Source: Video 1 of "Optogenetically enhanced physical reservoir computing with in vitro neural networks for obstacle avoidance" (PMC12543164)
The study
The authors grow networks of mouse cortical neurons (from embryonic day 15) in dishes, stimulate chosen regions with patterned light, record activity by calcium imaging, and use the signals to steer a virtual car.

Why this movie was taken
To compare stimulation patterns. Viral vectors (AAV) added on day 3 in culture make the cells express CheRiff-eGFP, a channel opened by blue light, and jRCaMP1b, a calcium sensor that changes brightness when neurons fire. Green light (565 nm) excites the sensor; blue light (470 nm) is shaped by a micromirror device and projected through a 10× objective. Images are greyscale, widefield. Three conditions are listed: (a) circle at 1 mW/mm², (b) circle at 5 mW/mm², (c) ring at 1 mW/mm². They appear to be shown one after another, with optical power density printed at the top; the first and last frames show different fields. In a still in the paper, bright rings mark where blue light was applied. Frame interval and scale are not given.

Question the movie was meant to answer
How does network activity depend on the shape and power density of the light stimulus?

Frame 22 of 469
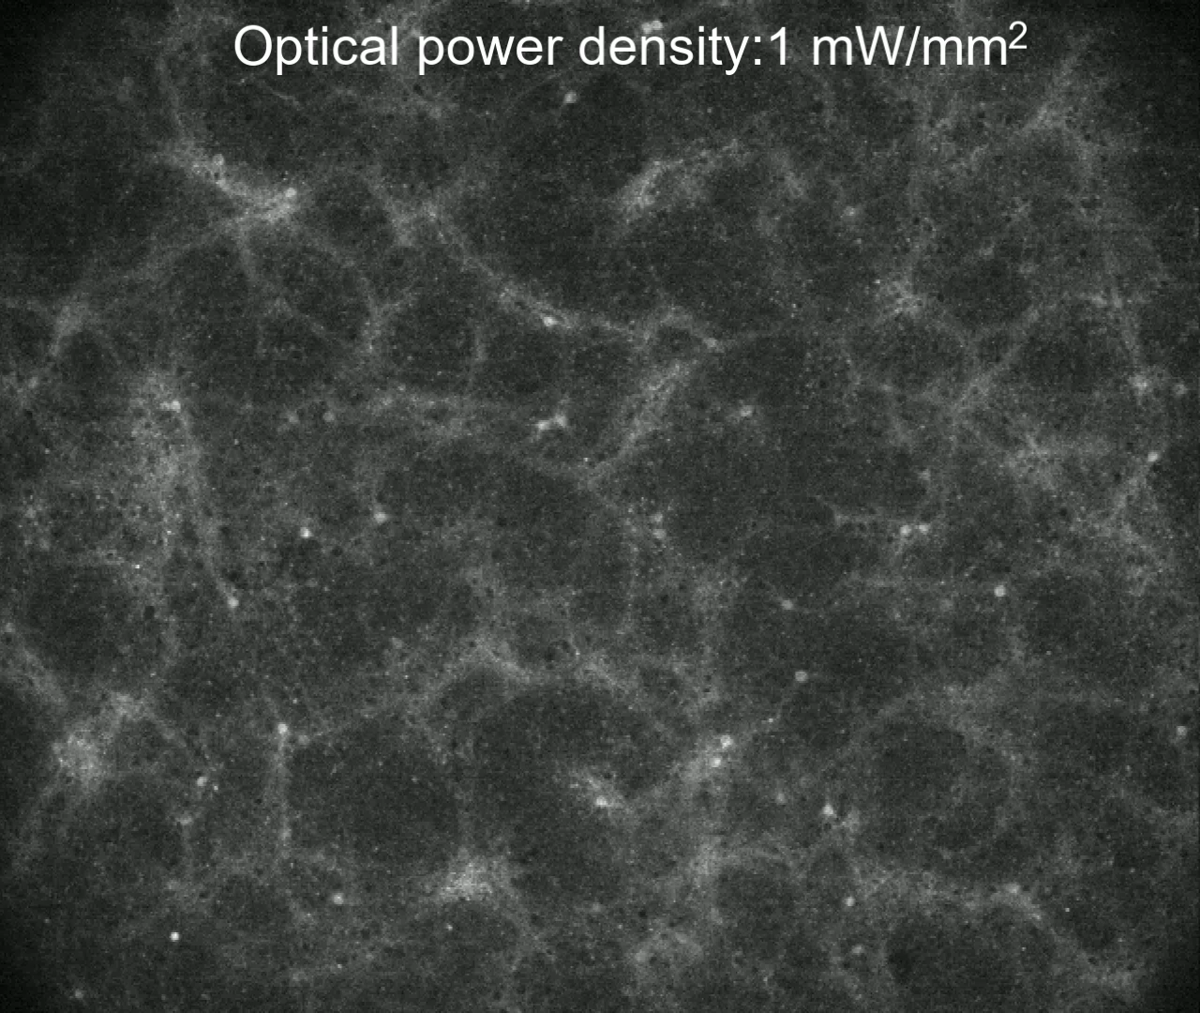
These mouse cortical neurons have wired themselves into a flat network: cell bodies sit along a mesh of bundled axons and dendrites, with sparser patches between. In such cultures, mostly excitatory synapses with an inhibitory minority let firing spread from cell to cell, often as bursts that sweep the whole dish.

Two introduced proteins make the network controllable and readable. CheRiff opens in blue light and lets cations in, depolarising the neuron to threshold. Spikes then open voltage-gated calcium channels, and jRCaMP1b brightens as it binds the incoming calcium, reporting firing indirectly and more slowly than the spikes themselves. The experiment will drive one region, presumably the circle at 1 mW/mm² first, and ask whether activity stays with the directly lit cells or recruits their synaptic partners outside.

For now the network looks quiet. jRCaMP1b signal is dim across the neurite mesh, and no illuminated circle or broad calcium rise is visible. Scattered somata, such as the pair beside a thick neurite bundle below centre, stand out, but one frame cannot separate active cells from those that simply express more sensor or are unhealthy and calcium-loaded. I take this as a provisional baseline.

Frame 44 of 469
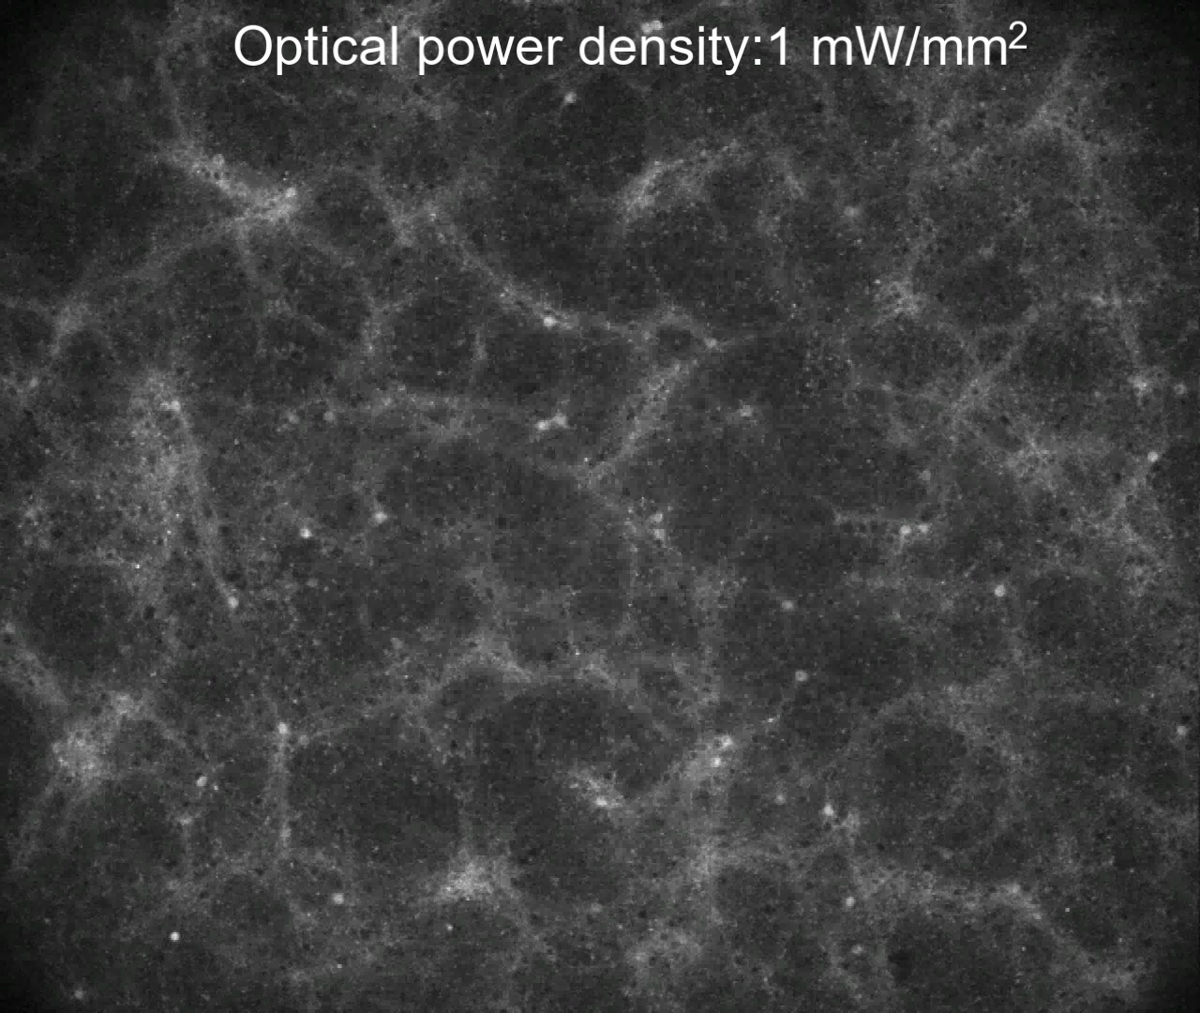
The network receives its first blue pulse just before the current frame, and nothing outside the lit patch answers. For about two frames a sharp-edged central disc glows over the lower end of a neurite bundle and the soma pair beside it, so CheRiff there is presumably opened and depolarises the lit membranes. The glow is probably mostly blue-excited eGFP on CheRiff plus stray blue light, so it cannot be read as calcium.

Unlit somata and mesh keep their jRCaMP1b signal, both during the quiet stretch before the pulse and just after it. No culture-wide burst is triggered, and the green excitation light alone is not visibly driving the culture. The steady bright somata fit high sensor expression or chronically raised calcium better than separate firing episodes, though sustained firing is not excluded.

Inside the patch the whole disc is still slightly brighter now, cell-poor areas included, so this is probably image carry-over from the flash. Whether the directly lit cells fired cannot be judged yet, and isolated spikes elsewhere could go unseen, because a single spike changes jRCaMP1b only slightly.

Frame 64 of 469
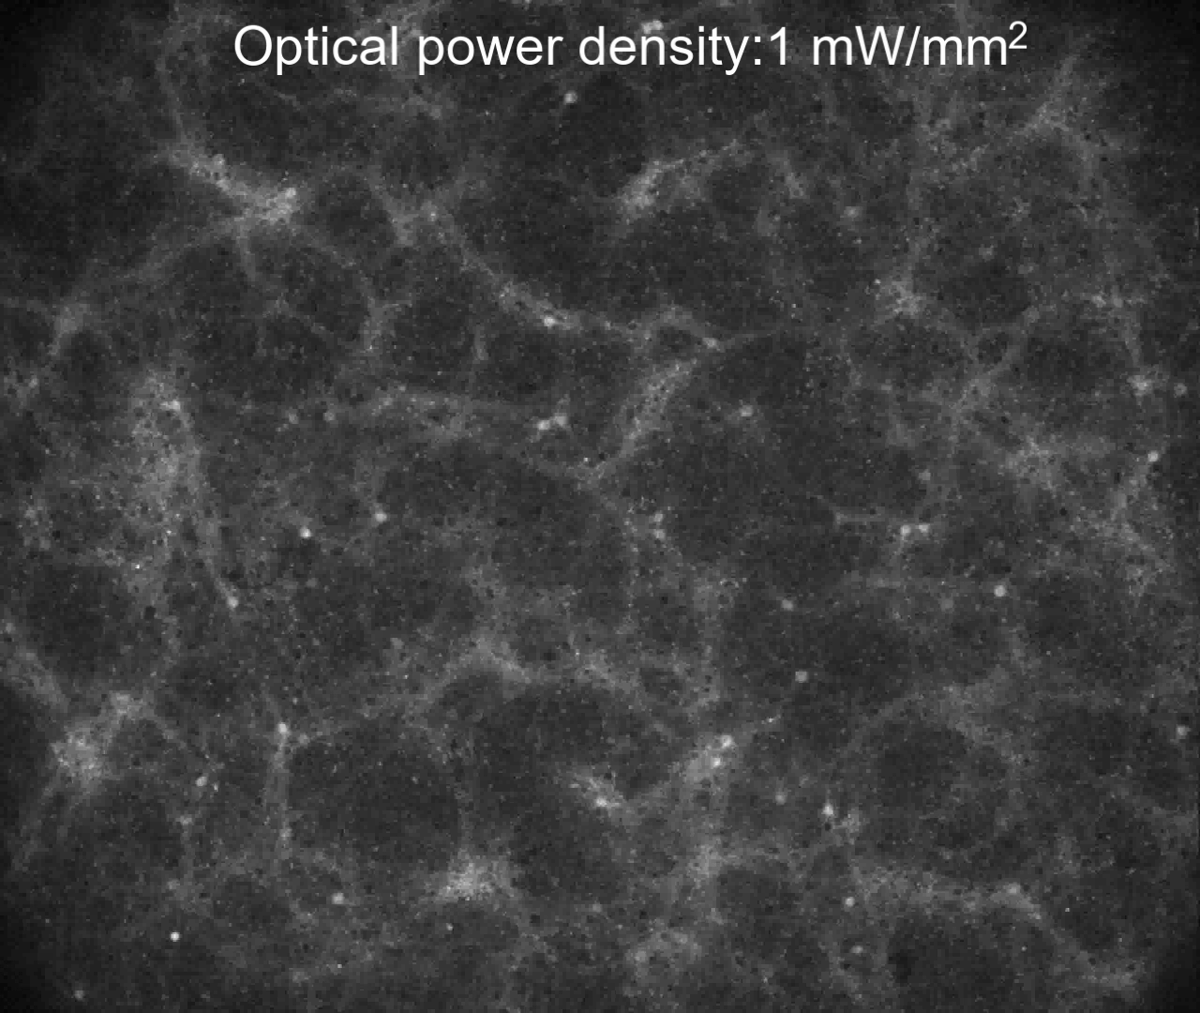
The network remains at rest after the first pulse: no unlit soma or bundle shows a calcium transient, no delayed burst follows, and no further pulse arrives. The faint brightness left across the lit disc fades evenly, cell-poor areas included, and fine texture is lost with it, so it was more likely video compression than calcium. The directly lit soma pair ends at most a few percent above its starting jRCaMP1b signal, too little to call a response.

One pulse at this power has therefore not ignited the culture. The quiet also suggests that it is not bursting often on its own, although without a frame interval I cannot say how long the silence lasts. Many mature cortical cultures burst spontaneously every few seconds to minutes, so this one may be between bursts, or its synaptic drive may be too weak or too inhibited to ignite one. A calcium rise locked to later pulses would favour CheRiff as the trigger over a chance burst.

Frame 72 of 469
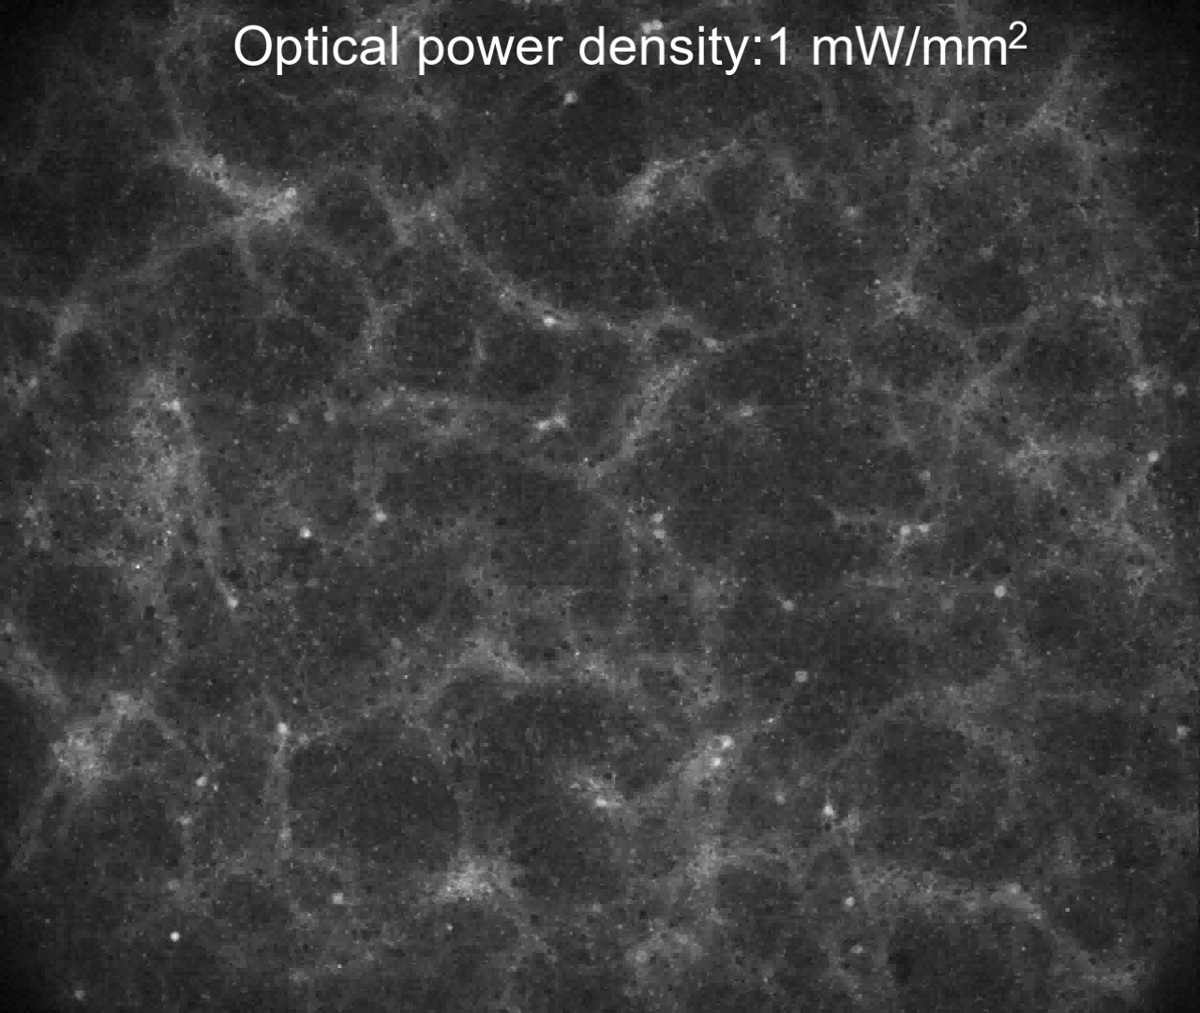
A second blue pulse opens CheRiff in the same small central patch, and now a few directly lit cells keep a raised calcium signal while the network outside stays silent. The disc appears abruptly, dims somewhat and is gone by the current frame. Its sharp edge cuts across a continuous neurite bundle, marking where light fell rather than how far firing spread. The glow, strongest along the bundle and its branches, is probably mostly blue-excited eGFP on CheRiff and so maps channel-rich membrane, not calcium.

Once the glow has gone, the soma pair inside the disc and a spot on the lit bundle are roughly 5–10% brighter than before the pulse, whereas most other lit structures and the unlit somata are nearly unchanged. Such selectivity argues against leftover glow and fits jRCaMP1b reporting spikes in a few responsive cells, although calcium entering without spikes could also contribute.

Outside the disc, a faint haze brightens mesh and cell-poor gaps alike and vanishes with the pulse, which fits scattered light better than synaptic recruitment. The driven cells are probably too few to ignite their partners.

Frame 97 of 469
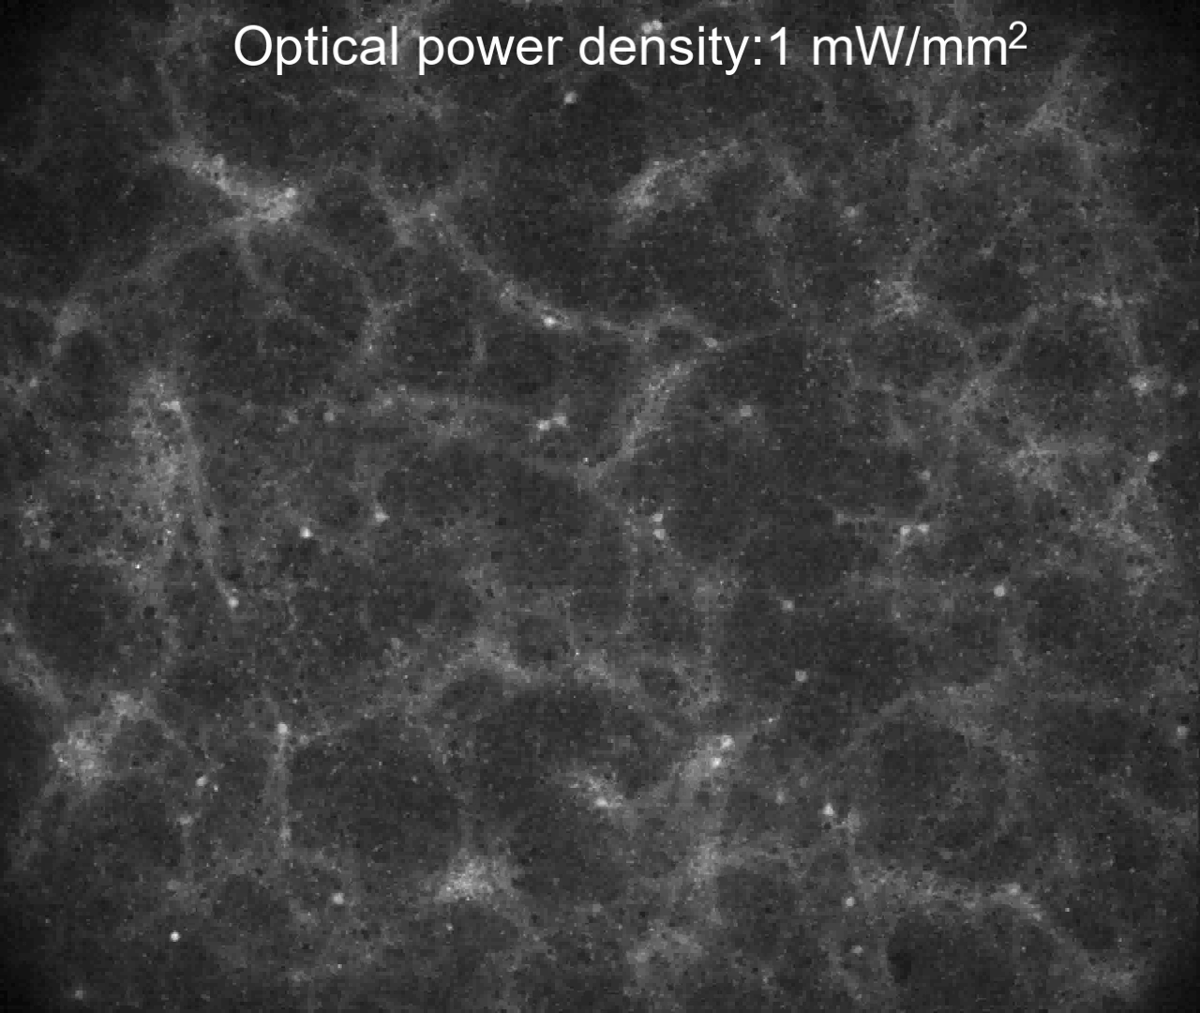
The network stays quiet between pulses, then a third pulse opens CheRiff in the same central patch and again raises calcium only in a few lit cells. Before it, the soma pair and the spot on the bundle hold the gain left by the second pulse; after it they stand a little higher again, while unlit somata and distant mesh do not change. The interval between pulses shows no delayed burst or reverberating activity outside the disc.

During the weaker phase of the flash, the soma pair and the bundle's lower end shine most, so these membranes probably carry abundant CheRiff-eGFP. They are also the places where the jRCaMP1b signal climbs, as expected if the most excitable cells are those with most channel.

In other work, CheRiff is half-activated at about 0.2 mW/mm² (PMC10558203), and 10 ms at 0.08 mW/mm² is reported to evoke single spikes (PMC6041400). Subthreshold drive is therefore unlikely in strongly expressing cells. More probably, a handful fire but cannot recruit the rest of the culture.

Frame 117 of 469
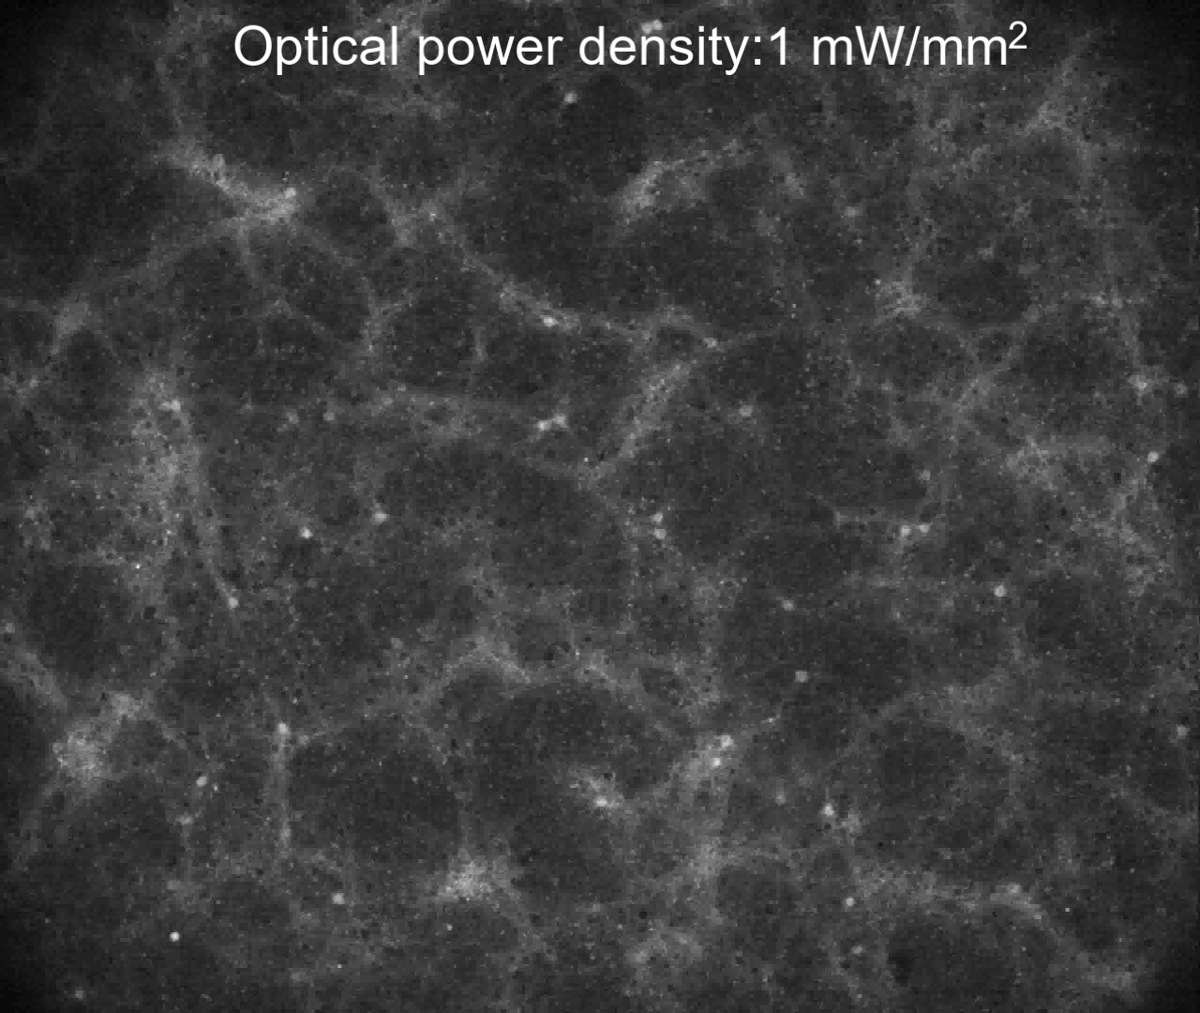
The network stays at rest after the third pulse, with no new flash and no delayed burst, but the directly lit cells do not return to baseline. The soma pair and the bundle spot keep jRCaMP1b signals roughly 10% above their starting level, while unlit somata hold theirs. Pulses therefore add up locally: these cells have not cleared the calcium from one pulse before the next arrives.

CheRiff closes with a time constant of about 16 ms once blue light ends (PMC10558203), so the persistence is not continued channel opening. Slow calcium extrusion, slow jRCaMP1b decay or continued firing of those cells could each sustain it. None of this carries outward. In other cultures a burst ignites only when enough connected neurons fire nearly together, and this small disc at 1 mW/mm² probably recruits too few, or local inhibition contains them. Sparse firing elsewhere, below jRCaMP1b's detection limit, remains possible. A larger driven group or stronger light would test the recruitment idea, which makes the 5 mW/mm² and ring conditions useful comparisons.

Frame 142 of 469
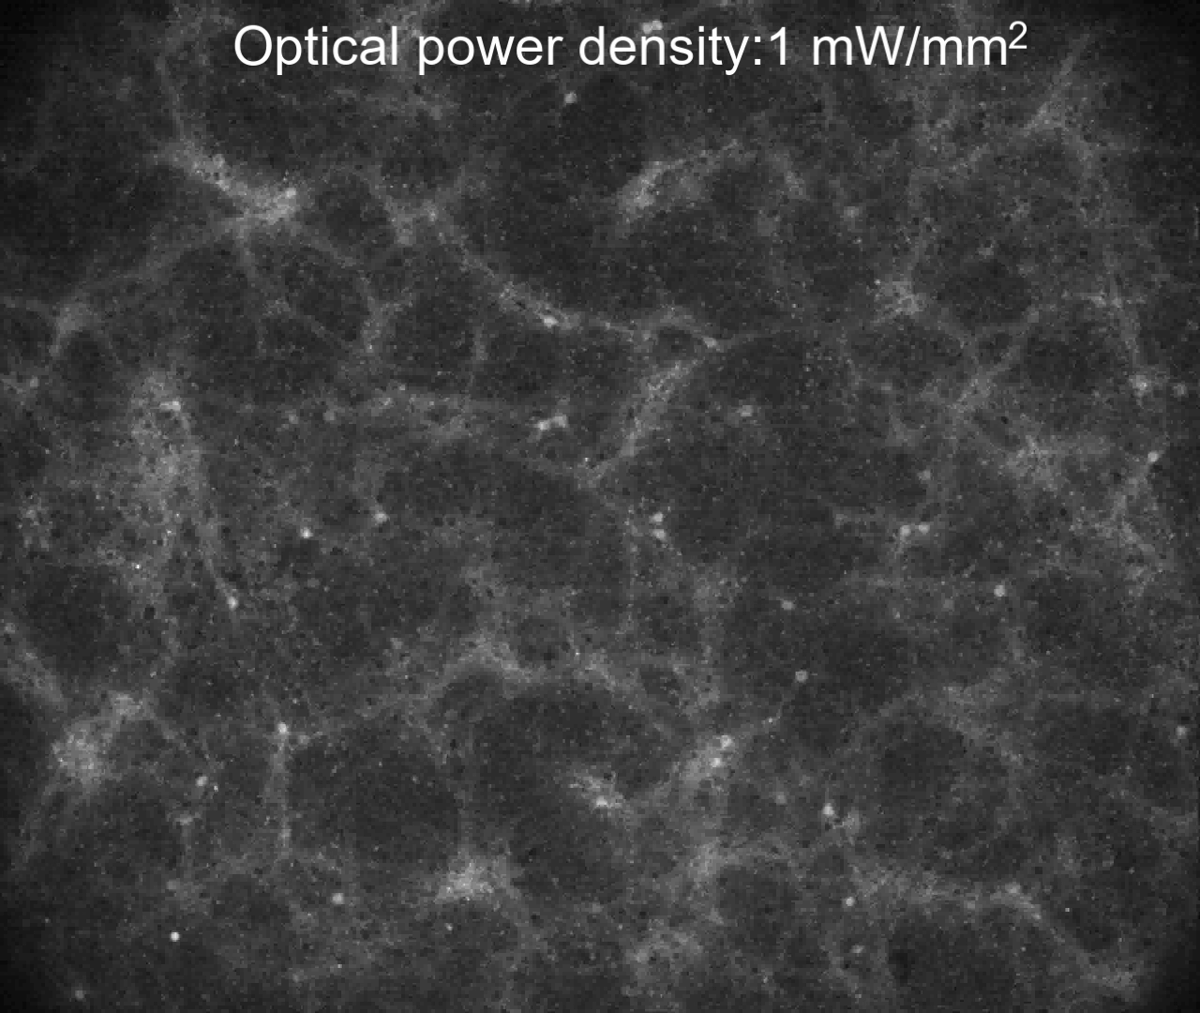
The network answers a fourth blue pulse as it did the previous two: CheRiff is driven in the same central patch, calcium rises a further step in the soma pair there, and nothing spreads. During the pulse the glow nearly saturates and hides the lit cells. Afterwards, and through the current frame, the pair stands roughly 10–20% above its starting jRCaMP1b signal, while unlit somata are unchanged and most other lit structures are flat. The halo brightens mesh and cell-poor gaps alike, again fitting scatter.

The pulses come at regular spacing, about 25 movie frames apart. Repetition loads the responsive cells with calcium, yet has not visibly primed the network to burst. In other work, jRCaMP1b lacks the blue-light photoswitching that confounds jRGECO1a (PMC4846379), which supports reading the persistent step as calcium. A light-induced change in the fluorophores would also be expected in the other lit structures, and they do not show it. The driven group is probably too small, or too strongly inhibited, to recruit its partners.

